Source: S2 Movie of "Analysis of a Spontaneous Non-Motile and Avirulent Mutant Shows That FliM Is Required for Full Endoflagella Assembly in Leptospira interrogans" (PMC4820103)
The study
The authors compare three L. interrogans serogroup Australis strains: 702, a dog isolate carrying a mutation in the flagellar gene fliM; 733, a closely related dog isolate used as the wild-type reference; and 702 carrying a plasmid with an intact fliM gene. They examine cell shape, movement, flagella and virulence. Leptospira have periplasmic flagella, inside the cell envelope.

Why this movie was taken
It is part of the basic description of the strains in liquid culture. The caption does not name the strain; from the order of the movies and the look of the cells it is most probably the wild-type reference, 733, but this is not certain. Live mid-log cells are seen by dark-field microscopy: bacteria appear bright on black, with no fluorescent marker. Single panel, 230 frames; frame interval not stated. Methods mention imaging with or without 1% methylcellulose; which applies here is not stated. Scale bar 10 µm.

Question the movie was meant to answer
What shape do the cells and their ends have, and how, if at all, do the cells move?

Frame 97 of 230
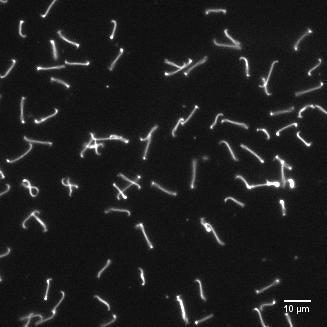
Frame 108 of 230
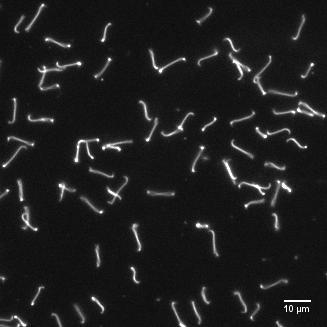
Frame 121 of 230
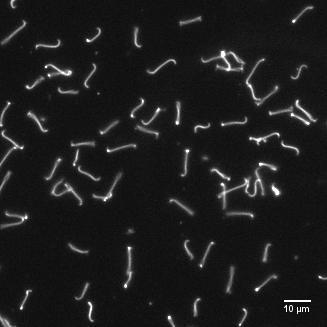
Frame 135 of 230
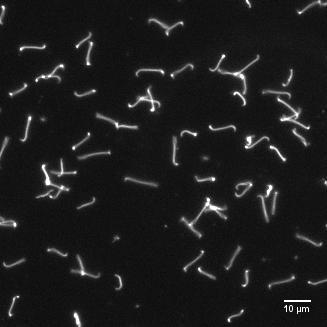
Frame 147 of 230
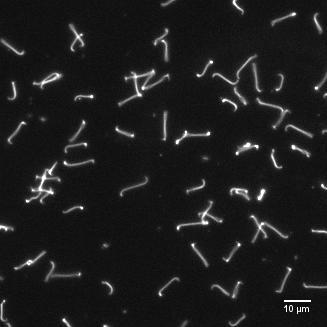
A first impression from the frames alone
One of the longest-lasting pairs is assembled in view from two separate cells, so it is a capture and not unfinished division. Seen: at frames 97-99 an S-shaped cell and a slightly longer curved cell drift side by side with a gap between them. They touch by about frames 105-108, overlap tightly through frames 118-158 with an apparent curl, and part at about frames 164-169. A third hooked cell drifts beside them and helps keep track of identity. This revises notes 11, 12 and 14, which left late division open. Inference: both cells are often hooked at both poles and neither travels, so two turning hooks may catch and hold each other, while swimmers detach because they produce net thrust. Weak adhesion without opposing thrust would look the same.

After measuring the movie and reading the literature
Two drifting Leptospira meet, overlap and part
In one pair, two separate, barely travelling Leptospira drift together, overlap for about 50 frames and part again; slow drift is enough to explain most of it, a brief weak hold cannot be excluded, and nothing shows that their hooked ends catch.

Leptospira turn a hooked or spiral end at each pole. When both ends behave alike the cell turns without travelling, as the source paper itself says. The first reader saw two such cells come together, overlap and part, and asked whether their hooks catch.

The event is real, in this one pair. Every frame from 70 to 180 was inspected. A short S-shaped cell and a longer hooked cell are separated by clear background at frames 88-102, meet by about 108-110, overlap until about 156 and part by about 164. A third cell serves as a landmark. The contact was therefore formed in view and is not unfinished division. Whether the two were siblings before frame 88 cannot be judged.

Neither travels: net of a common flow of about 0.7 px per frame they move 0.06 and 0.25 px per frame, against a population median of 0.49. The contact is long: 58 completed merges in this movie last a median of 4.5 frames and at most 32, though many others were cut short.

Does anything hold them? Against plain drift, relative motion slows after touching, and from frame 125 to 163 it is only 6.4 px. Among free slow pairs chosen by their earlier speed, 2 of 10 move so little in 38 frames. My earlier comparison, which gave closer agreement, had chosen pairs by the outcome. For plain drift, the cells slide 9.2 px in the first 15 frames of contact, and over the whole contact they shift by 15.4 px, much like the long cell and its unjoined neighbour, 16.3 px. The samples are small: only 4 free pairs could be followed for 53 frames.

Hooks in particular find little support. The apparent curl is the short cell turning nearly end-on, and the contact moves from end-to-end to side-by-side. In the straight-ended mutant at least three touching groups are present in all 16 sampled frames, so long contact does not need hooks. That control does not separate adhesion from slow motion, since the mutant cells hardly move.

The best reading is an ordinary encounter of two drifters (about 60%), with a brief weak hold or mutual obstruction next (about 22%), and hook catching at about 8%. Physical touch and depth remain untested, and frame interval and medium are unknown. The paper's text passages, Fig 1, S2 Fig, S3 Fig and Table 1 do not report pair contacts. The correction from division to encounter stands; the mechanism does not follow.

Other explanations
1. Brief weak hold without hooks, by adhesion or by mutual obstruction and near-field drag (about 22%). For: the slow phase at 125-163 (2 of 10 free pairs move so little); Leptospira adhere to surfaces and form aggregates. Against: 9.2 px of sliding in the first 15 frames of contact; clean parting; hand-read midpoints are smoother than automated centroids, which exaggerates the difference. The mutant's long crossings fit adhesion as well as slow motion.
2. Hooks catch and hold (about 8%). For: hooked ends on both cells, slow phase. Against: the contact moves from end-to-end to side-by-side; long contacts in the straight-ended mutant; most merges of hooked cells are short. Interlocking is not visible at this resolution.
3. Overlap at different depths without touching (about 8%). For: single projection. Against: both in focus; S cell reorients during the overlap, though it could do so alone.
4. Unfinished division: excluded for this contact (separate at 88-102). A sibling relation before frame 88 cannot be excluded; the region is crowded.
5. Identity swap: about 2%.

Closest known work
Nearest opened: PMC4820103 (source, passages): hooked ends, symmetric rotation without travel in the same cells; no pair contacts.
PMC7419657 (opened, passages): Leptospira adhere to and crawl on surfaces, ends gyrate; cell-surface, not cell-cell.
PMC11837522 (opened, passages): review of aggregates and biofilms, aggregates from the first day; no timed pair encounters.
PMC7434897 (opened, passages): end shapes switch, asymmetric ends drive travel; single cells.
PMC7242426 (abstract only): tangling of flagellar filaments, not whole cells.
Left as new: one timed pair encounter, a descriptive detail. Seven searches found no paper timing pair contacts between free Leptospira; the search is limited.

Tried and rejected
The first claim, that touching cells move relative to each other just as slow free neighbours do, was withdrawn: that control selected pairs by the outcome, and selecting by earlier speed shows a slow phase in the pair. The pair tracker broke at contact, so poles were read by hand. Survival estimates of merges are not used, since many events end by a third cell or edge. The merge detector gave no events in the mutant and the script stopped there; its size window excludes long cells, so that null is not used and the mutant was judged by viewing. Slow-pair statistics in the complemented strain rest on 3 pairs and are not used.

